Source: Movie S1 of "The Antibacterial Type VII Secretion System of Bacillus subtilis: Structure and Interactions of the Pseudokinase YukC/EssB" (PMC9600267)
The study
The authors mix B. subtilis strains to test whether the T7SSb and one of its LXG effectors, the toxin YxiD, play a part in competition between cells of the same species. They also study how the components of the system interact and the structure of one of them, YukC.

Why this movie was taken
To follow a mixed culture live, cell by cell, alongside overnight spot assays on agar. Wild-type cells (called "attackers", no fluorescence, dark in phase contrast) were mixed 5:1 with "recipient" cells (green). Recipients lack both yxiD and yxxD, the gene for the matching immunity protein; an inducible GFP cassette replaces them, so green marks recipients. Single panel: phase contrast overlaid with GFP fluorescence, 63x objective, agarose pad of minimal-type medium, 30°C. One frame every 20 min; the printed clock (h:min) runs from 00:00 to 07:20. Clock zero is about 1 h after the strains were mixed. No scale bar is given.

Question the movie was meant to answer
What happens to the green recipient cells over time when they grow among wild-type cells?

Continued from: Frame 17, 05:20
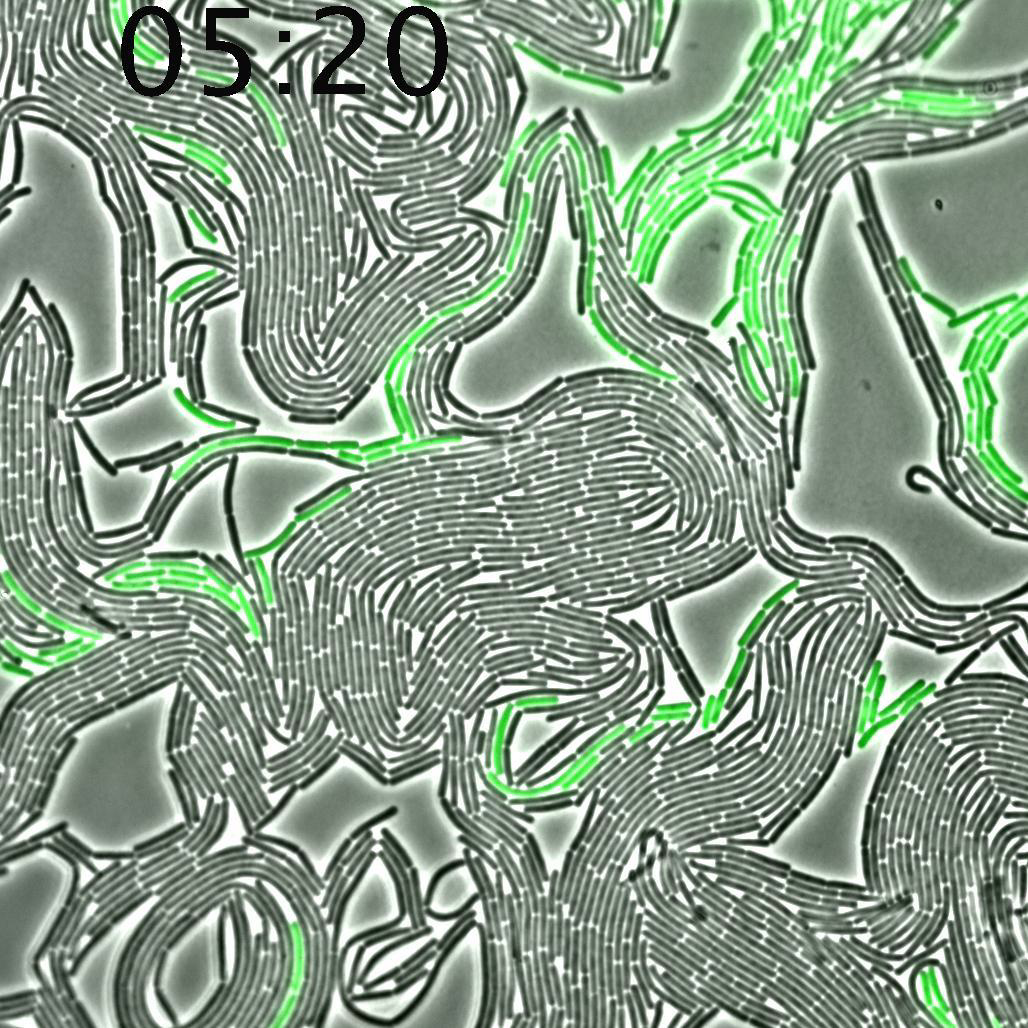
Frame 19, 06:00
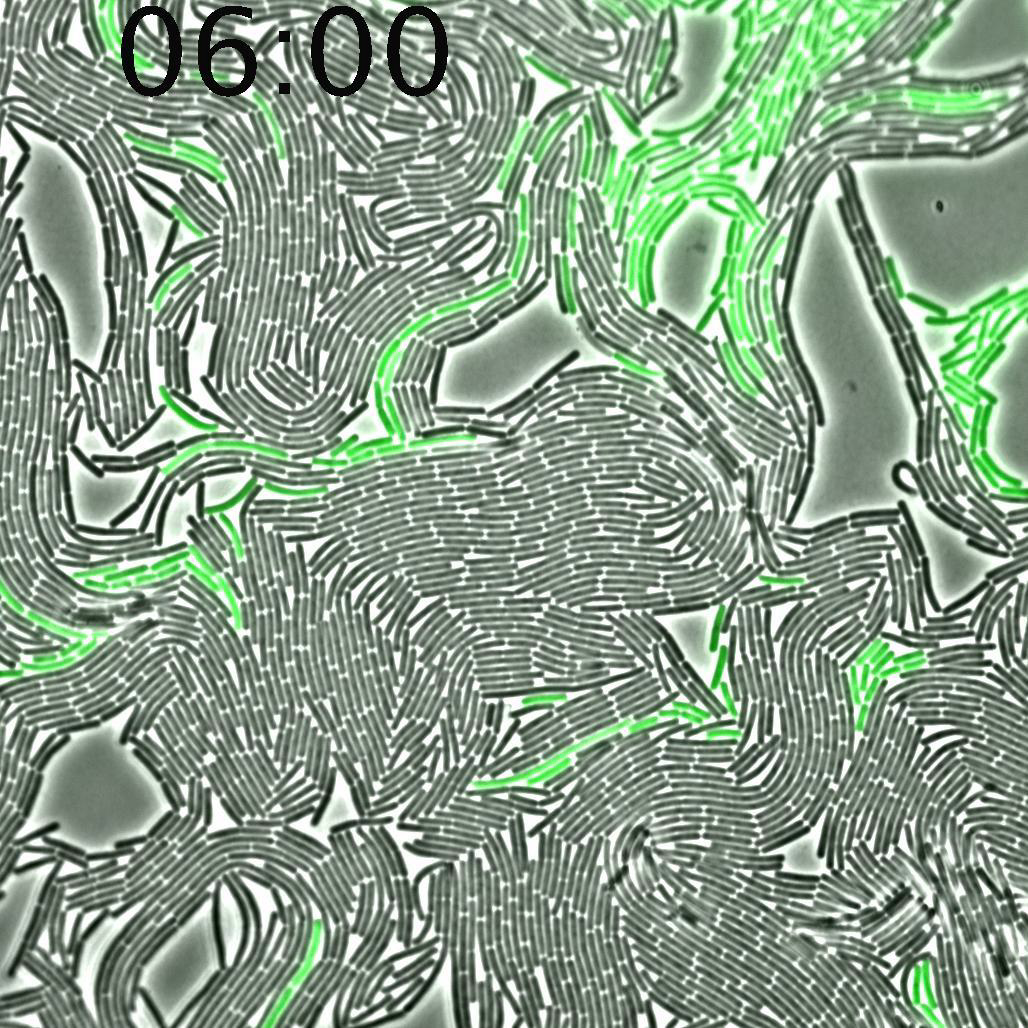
Recipients in kin clusters still multiply, whereas those lined by attackers have mostly stopped lengthening and are being lost one rod at a time. The recipient stretch running down from the arch loses a rod between 05:40 and 06:00: a pale, GFP-free outline lies in its place, with recipients still bright before and after it. That is a lysed cell, not an attacker that slid in. The rod forming the inner arm of the recipient-lined hairpin also disappears, leaving a small pale fleck, and attackers fill the cavity, so the curved chain is left as a nearly straight row.

The surviving hanging rods gain only a few per cent over the interval, and the row between whorl and upper-left bundles has several long rods that barely lengthen, while nearby attackers have divided into shorter cells. In the straightened row, a long stretch shows no division gap, as if it had elongated without separating.

Other recipients are healthier. The V-shaped group fans into more short rods, and the clusters beside open agar grow by roughly a sixth. Compression still moves cells: the chain bordering the small triangular gap bends over by 05:40, and dark rods overlie others at the whorl's edge and at lower right, as attackers are forced out of the monolayer.

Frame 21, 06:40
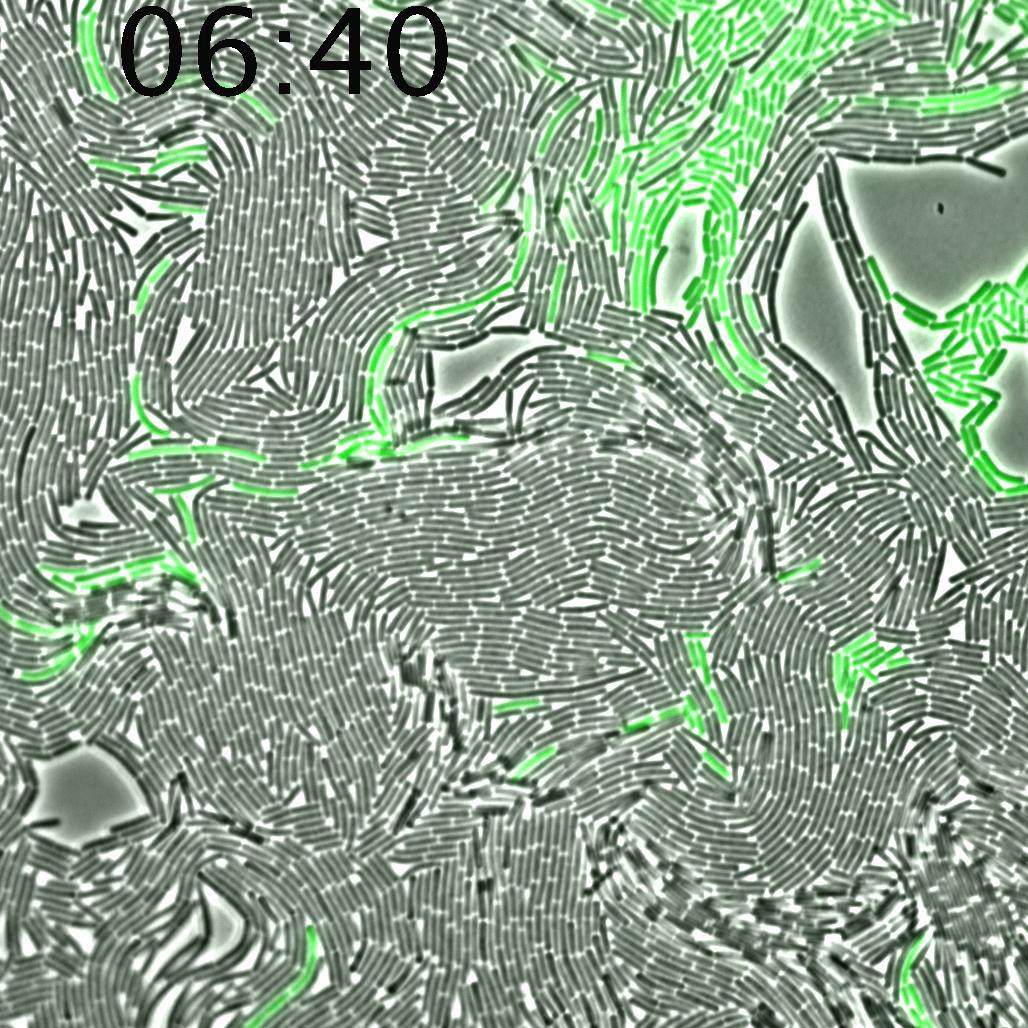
Recipient gains and losses now balance: the GFP-bearing area stays almost flat from 06:00 to 06:40. Clusters facing open agar or their own cavity still expand, but recipients among attackers do not. In the row beside the upper-left bundles, the long rods add no length; two show a new division gap, so a last septum can complete without further growth.

The largest single loss comes between 06:00 and 06:20. The long, undivided stretch below the closing pocket vanishes, leaving short separated pieces with attackers between and beyond them. Its absence between consecutive frames, without gradual dimming, resembles the lysed rods seen earlier, although no ghost remains here and attackers have closed the space.

Burial is a weaker explanation for this loss than for some others. Attackers forced upward form a new stacked band in the lower centre, but where dark rods overlie recipients next to the whorl, GFP still shows through. The descending arm of the left recipient group shortens directly under a stacked band, so displacement may contribute there.

The curved chain beside the whorl persists with both sides against attackers, without visibly lengthening. Persistence of GFP is therefore not proof of health: these rods may be arrested but intact, which is what an RNase alone would be expected to produce.

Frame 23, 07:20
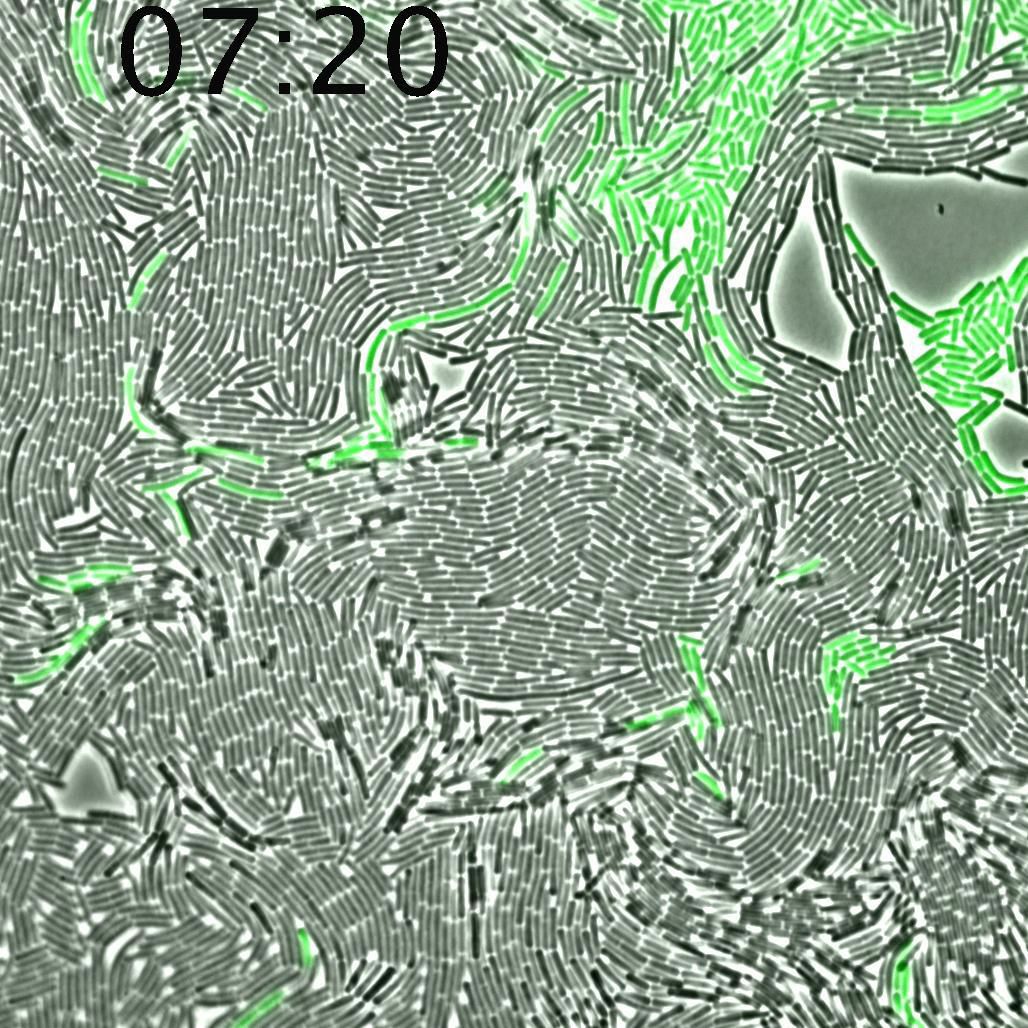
Recipients are now lost faster than they multiply: the GFP-bearing area falls by about 8% from 06:40 to 07:20, the first clear net decline. By 07:00 a lone recipient below the central whorl, another beyond its upper edge and one in the upper-left group have gone. The upper-left one leaves a faint, pale, GFP-free outline between attacker rows, and by 07:20 attackers have closed over it. This is another lysed recipient, at a place where the layer is still flat, so burial does not explain it.

The bottom-left chain splits into two pieces with a GFP-free interval by 07:00. By 07:20 the left-hand recipient row shortens, the thin strand below it at the field edge is gone, and the row between whorl and upper-left bundles loses length. Stacked attackers lie near several of these, so not every loss need be lysis.

The long rods still flanked by attackers have not grown appreciably for an hour or more, including the curved chain, so survival here means arrest rather than escape. Dense recipient clusters persist, probably because inner cells touch mainly kin, and the one facing open agar at the edge still expands. Attributing arrest and lysis to YxiD needs T7SSb- or YxiD-deficient attackers, since this movie reports neither secretion nor toxin entry.

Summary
Two *B. subtilis* strains grow in one sheet. Wild-type attackers can make the toxin YxiD and its immunity protein YxxD, whereas GFP-marked recipients make neither. In the first hour both strains double in length, and growing chains push into neighbours, creating contact. By 03:00 chains kink and break at junctions, packing recipients beside attackers. Most recipients keep growing, but a terminal rod wedged between attackers has not lengthened since about 01:20, and from 03:40 another attacker-lined chain stalls.

From 04:00 to 04:20 the first recipient lyses, leaving a pale, GFP-free ghost at 04:20. More ghosts follow at 05:00, 06:00 and 07:00. Recipient area stops rising at 04:40, then creeps up through cluster growth and falls by about 8% after 06:40, while attackers fill the layer and are forced upward. The sequence fits local arrest followed by occasional lysis, with toxin made or acting mainly as growth slows. In other work, LXG operons are expressed probably in early stationary phase and killing needs prolonged contact (PMC8321402).

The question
Recipients first multiply, then those among attackers stop elongating and disappear one by one, while large recipient clusters survive. Frames 00:00 to 01:00 show normal growth; 04:20, 05:00, 06:00 and 07:00 show lysed recipients. Compare the rods in the slit between the upper-left attacker bundles at 04:00, 04:20 and 05:00.

Recipients still far exceed the starting four, so the outcome is local killing and containment, not elimination. This movie alone cannot assign it to YxiD. In the companion movie with ΔyukC attackers, recipient area grows about 1.7-fold from 05:20 to 07:00, against about 1.06-fold here, and recipients wedged among attackers multiply. That supports a T7SSb effect, but each condition is one field, and the control began with more clustered recipients and more open space. It tests the secretion system, not YxiD itself.

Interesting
1. Recipient clusters persist while thin rows are lost. The curved, attacker-flanked chain survives too, but does not grow, so its GFP marks intact rather than healthy cells. Kin may shield inner cells, as herd protection does against LXG toxins in other work (PMC8321402). Confidence is moderate. Tracking each recipient's elongation against its attacker contact, with YxxD-complemented recipients, would test this.

2. Some flanked recipients stop elongating for an hour or more before any lysis, then lose GFP and phase density within 20 minutes. In *B. subtilis*, induced YxiD stopped growth at once without drastic lysis (PMC8321402), so bursting may be a late, indirect step such as autolysis. Confidence is high that these cells lyse, low on why. One-minute imaging with a membrane-permeability dye, and autolysin-deficient recipients, would separate the steps.

3. Clustered recipients splay into disordered short rods, while attackers mostly stay in aligned bundles and many attacker-flanked recipients remain long. Chain separation may differ between strains, through the deletion, GFP burden or founder geometry, or division may halt in touched recipients. Confidence in the contrast is moderate, in its cause low. Growing each strain alone, with swapped labels and labelled septa, would measure chain length and breakage.

